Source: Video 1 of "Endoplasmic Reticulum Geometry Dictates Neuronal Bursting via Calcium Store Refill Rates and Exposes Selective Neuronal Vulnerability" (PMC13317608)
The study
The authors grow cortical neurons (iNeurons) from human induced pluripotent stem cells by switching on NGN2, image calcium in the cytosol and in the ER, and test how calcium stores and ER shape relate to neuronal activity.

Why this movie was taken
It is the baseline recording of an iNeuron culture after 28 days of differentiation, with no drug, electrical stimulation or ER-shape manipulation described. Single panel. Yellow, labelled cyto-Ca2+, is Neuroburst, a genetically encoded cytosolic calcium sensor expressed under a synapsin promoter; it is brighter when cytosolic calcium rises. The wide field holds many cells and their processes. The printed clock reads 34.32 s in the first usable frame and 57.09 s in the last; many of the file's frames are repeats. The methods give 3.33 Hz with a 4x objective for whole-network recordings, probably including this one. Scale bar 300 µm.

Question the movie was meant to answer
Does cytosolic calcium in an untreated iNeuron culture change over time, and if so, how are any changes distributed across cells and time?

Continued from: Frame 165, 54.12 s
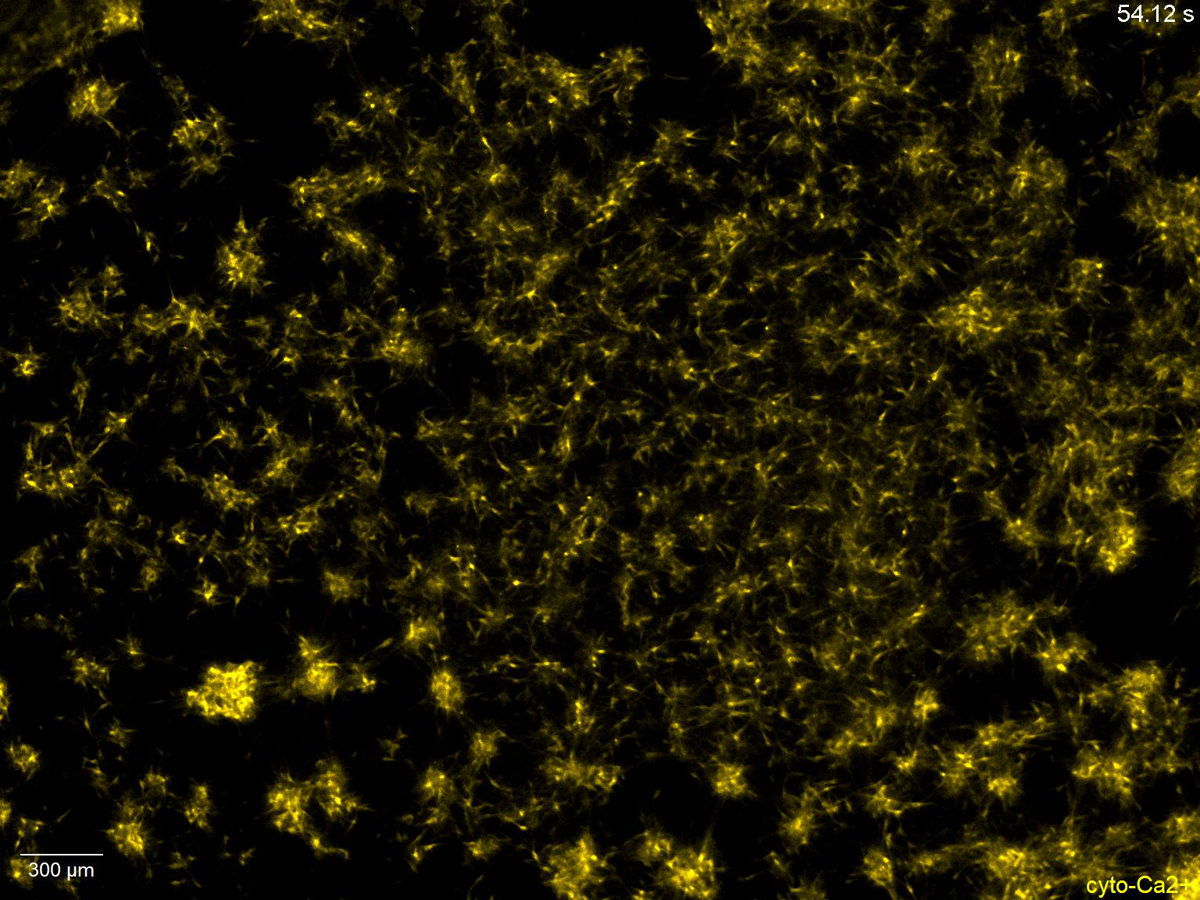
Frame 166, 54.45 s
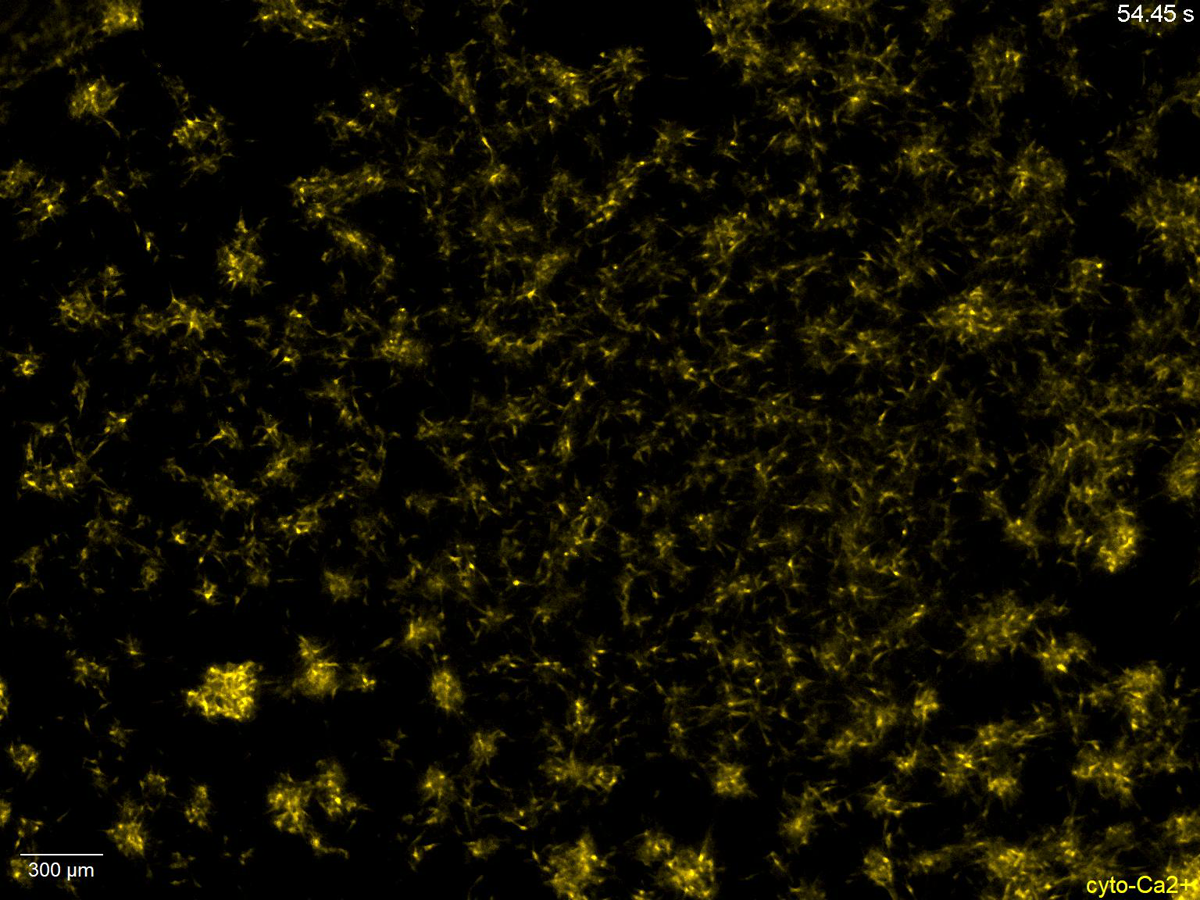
The neurons are still clearing the second burst's calcium, with no sign of renewed network firing. Neuroburst loses about a third of its remaining signal in this one sample, across clusters, mesh and processes, and no group of cells rebounds. The faint haze around clusters and the bridge from the densest cluster to its neighbour thin further, while compact clusters and short, thick profiles keep most of their signal. Removal by SERCA, plasma-membrane pumps and exchangers therefore still exceeds entry, probably helped by the same post-burst synaptic depression and potassium currents proposed after the first burst.

The densest cluster now dims visibly too, and its dark holes stay in the same places between fading strands. Holes that stay put as the strands empty fit fixed sensor-poor nuclei, unlabelled cells or gaps better than cell bodies filling late. The slow, shared decline matches the first recovery, although sensor unbinding probably contributes to both.

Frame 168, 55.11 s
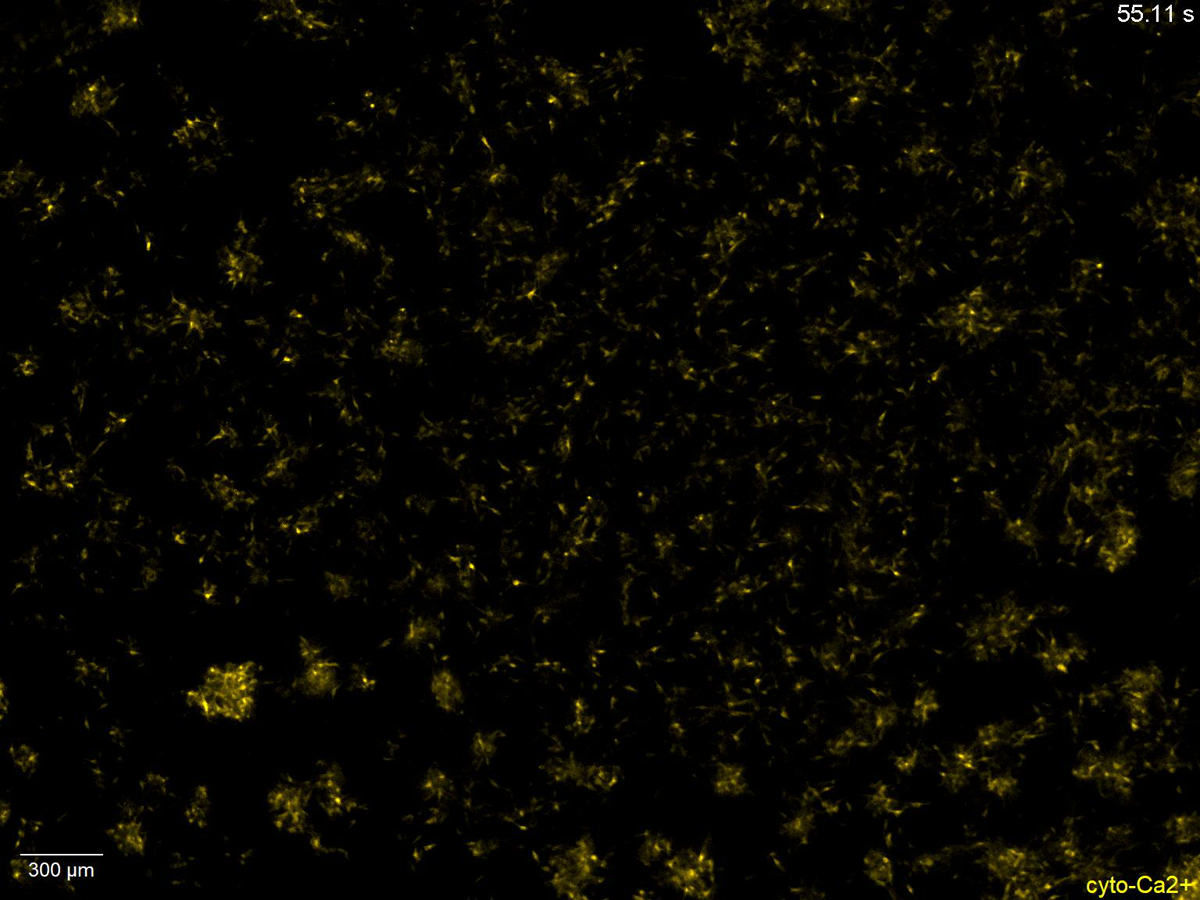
The neurons have cleared enough of the second burst's calcium that the network signal is again breaking up into separate cells. Neuroburst falls at both samples of this interval across the field, with no network rebound. The dense mesh loses most: its fibrous haze drains away, leaving short profiles that are probably cell bodies and proximal neurites. The densest cluster dims least, perhaps because its stacked cells and earlier clipping hide part of the fall.

Both bursts reach this fragmented state 2.3 seconds after their peaks, and largely the same cell bodies stay bright in each. That match suggests similar calcium loads in both rounds and clearance rates that belong to individual cells, although sensor unbinding, fixed brightness differences and the dark display cutoff also shape both decays.

One small bright profile in the mesh stands out more as its neighbours dim. It held on just as long after the first burst before fading to darkness, so it is probably a neuron that clears calcium slowly rather than one spiking alone.

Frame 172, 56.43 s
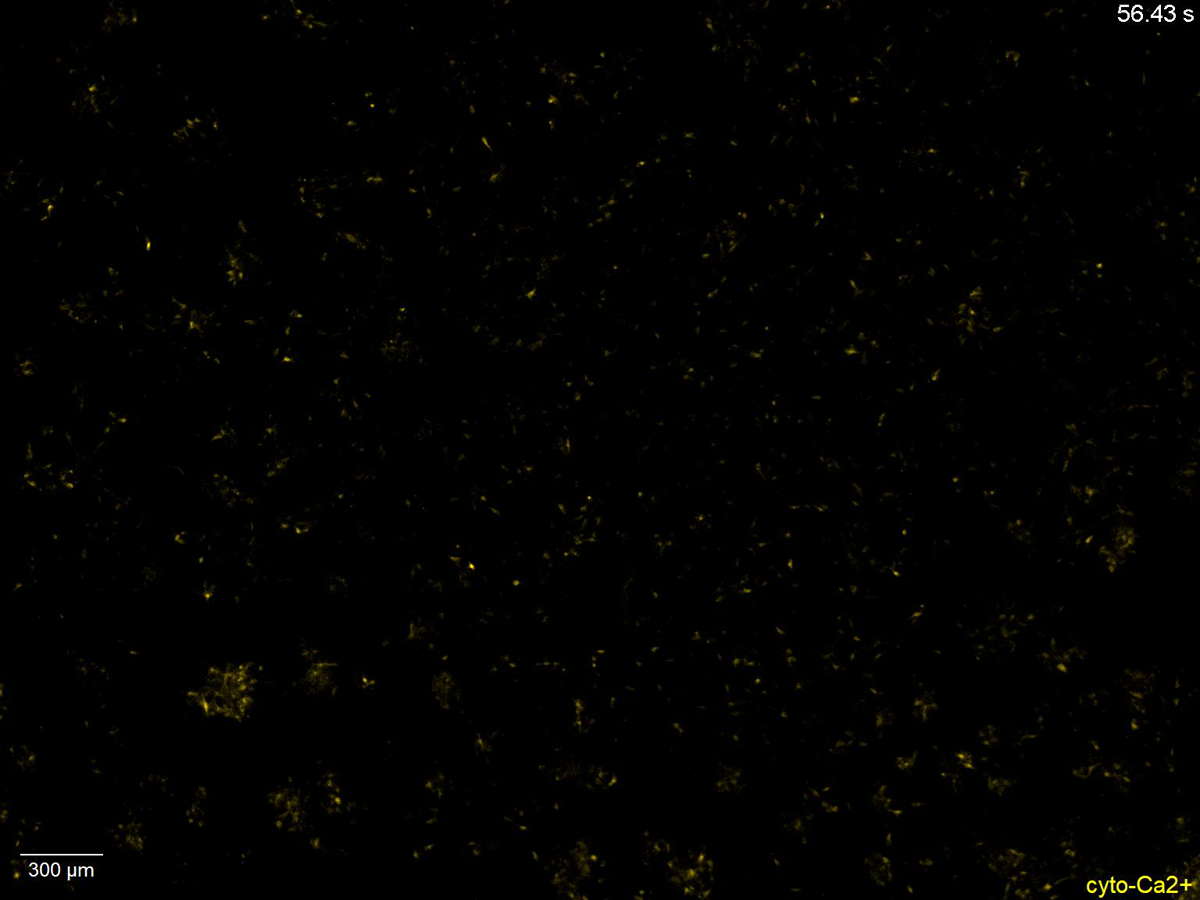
The neurons have now cleared most of the second burst's calcium. Neuroburst falls at every sample, across the whole field and with no network rebound, until mainly scattered cell bodies and faint cluster remnants stay visible. The larger drops come early and the later ones look smaller, as expected when SERCA, plasma-membrane pumps and exchangers slow as free calcium falls, although the dark display cutoff makes the end of the decay hard to judge. The culture is about three and a half seconds past its peak, and the first recovery looked much like this at a similar or slightly later stage, so both bursts follow nearly the same course.

The densest cluster keeps a faint net of strands around fixed dark holes, again favouring gaps or sensor-poor cells or nuclei. The bright profile in the mesh has dimmed with the others, as a slow clearer should. One small cell instead reverses, roughly doubling its signal over about a second from a low level, so it has probably fired by itself while the network stays silent. A few other isolated cell bodies remain bright and could be clearing slowly or carrying more sensor.

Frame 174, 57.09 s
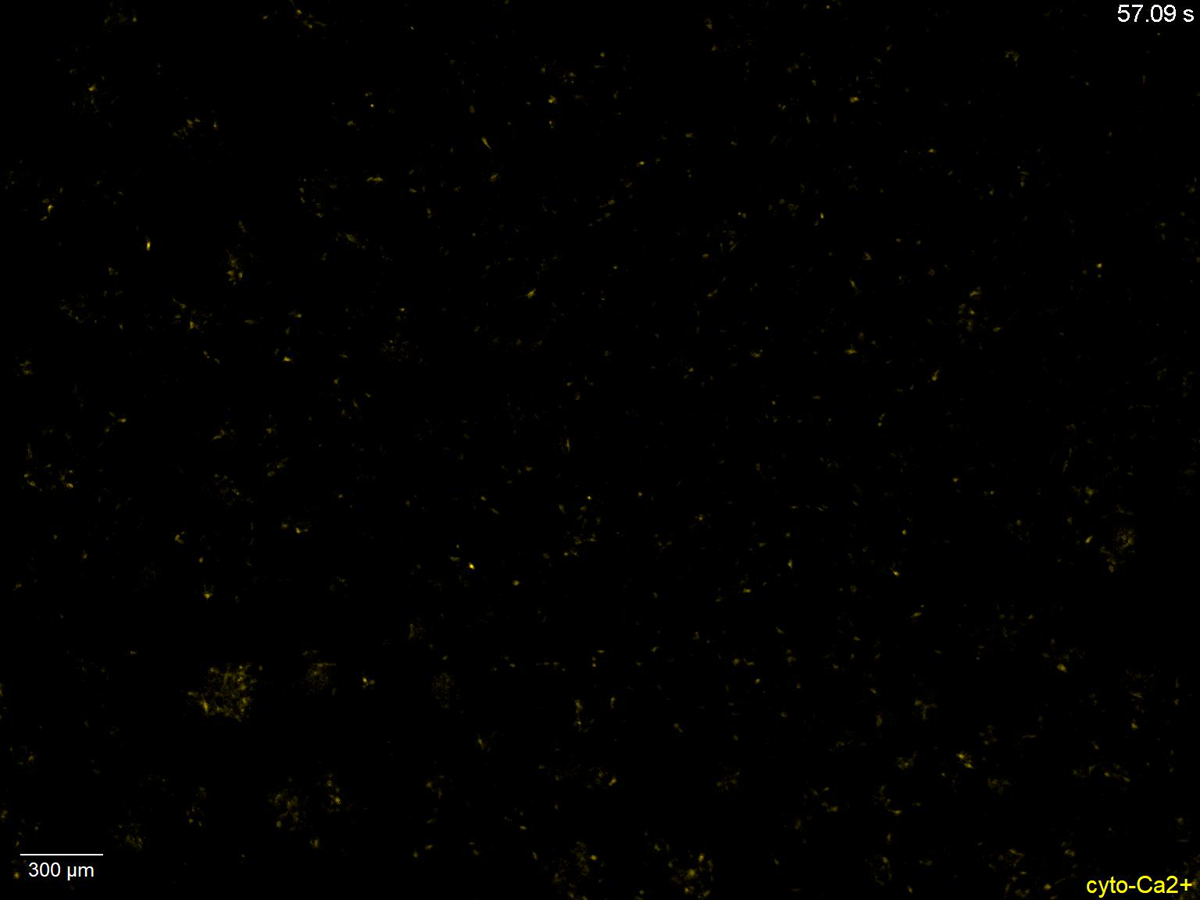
The neurons are still clearing the second burst's calcium about four seconds after its peak. Neuroburst dims at both samples across the field, with no network rebound, and many faint cell bodies drop out of view. The densest cluster and its rounded neighbours thin in place, so SERCA, plasma-membrane pumps and exchangers probably still outpace entry, with slow sensor unbinding adding to the tail. This decay has not reached the near-dark floor seen before the burst.

The isolated cell body about 1 mm from the densest cluster dims only slightly while its surroundings fade. It lagged in the same way after the first burst and then emptied, so slow clearance is its likeliest explanation. A small cell farther out, which had almost faded, doubles its signal within these two samples, so a single neuron has probably fired on its own.

The untreated culture therefore does change its cytosolic calcium, mainly in network-wide bursts that rise within one to two seconds, decay over several and are probably coordinated by recurrent synaptic excitation. Peaks fall near 15.8, 35.3 and 52.8 s, 17 to 20 seconds apart, with only scattered single-cell events in the quiet between them. ER involvement is not measured here.

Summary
These 28-day human neurons form clusters of cell bodies linked by axons and dendrites, and they repeatedly load and clear cytosolic calcium together. After an opening burst peaking at 15.8 s, Neuroburst shows a second that begins at 33.66 s, peaks at 35.3 s and is mostly gone by 39.27 s. Calcium then stays near the display floor from about 44 to 49 s. Scattered cell bodies brighten first, a faint glow fills the clusters at 51.48 s, and a third burst climbs steeply around 52.14 s, peaks near 52.8–53.1 s and is still decaying at 57.09 s. Each rise probably reflects repeated spikes, relayed through recurrent excitatory synapses, that open calcium channels. Diffusion or an ER calcium wave is too slow to coordinate over 4 mm of culture within about 0.3 s. As firing slackens, plasma-membrane pumps, exchangers and SERCA probably remove the load, while slow sensor unbinding stretches the decay. The diffuse signal, probably from fine neurites, peaks slightly earlier and fades well before cell bodies.

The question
Yes: cytosolic calcium in the untreated culture changes strongly over time, mostly as network-wide rises shared by clusters, mesh and bridging processes. The last burst shows this best, from faint onset (51.48 s) through the steep rise (51.81–52.47 s) to decay (53.79–57.09 s), and the frames at 34.32–39.27 s show nearly the same course. Peak intervals are 19.5 and 17.5 s, with no network event between, so the bursts recur; three cannot establish strict regularity. A few neurons also fire alone between bursts or load calcium before the rest. The dark cutoff hides the true resting level. Spikes, synapses and ER involvement are not measured here. The study's companion movie shows this same recording as its "before" panel: no burst appears in the panel with CPA, a SERCA blocker, and three return after washout. Bursting therefore depends on SERCA function, though CPA does not show how the ER contributes.

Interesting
1. Early signal is diffuse within clusters (51.48 s), whereas late signal sits in discrete cell bodies (57.09 s). At matched brightness, neurite-like regions reach half-rise about 0.1 s before cell bodies and fall to half about 0.6 s sooner, in both closely followed bursts. Depolarised hippocampal neurons also show faster dendritic calcium signals (PMC9795003). I am moderately sure, since out-of-focus light and the display cutoff could contribute. Higher-magnification imaging with separate soma- and axon-targeted sensors would test it.

2. Some neurons load calcium before the network does. One lone cell in a gap between small clusters is dark at 49.2 s and nearly at its maximum by 51.48 s, and it rises ahead of all three bursts, by roughly one to three seconds. It may be a leader, an intrinsically active cell, or simply very excitable; I am sure of its early rise but not of any causal role. Stimulating or silencing that cell while imaging the network would test it.

3. At 51.48 s the glow is clearer in many clusters of the open part than in the dense mesh, which later becomes bright. The open part reaches a tenth of its own peak about 0.1 s sooner, but by half-peak the lead has almost vanished. Bursts might start in a favoured region, but uneven sensor brightness or the display cutoff could explain this, so confidence is low. Faster imaging or multielectrode recording would test it.

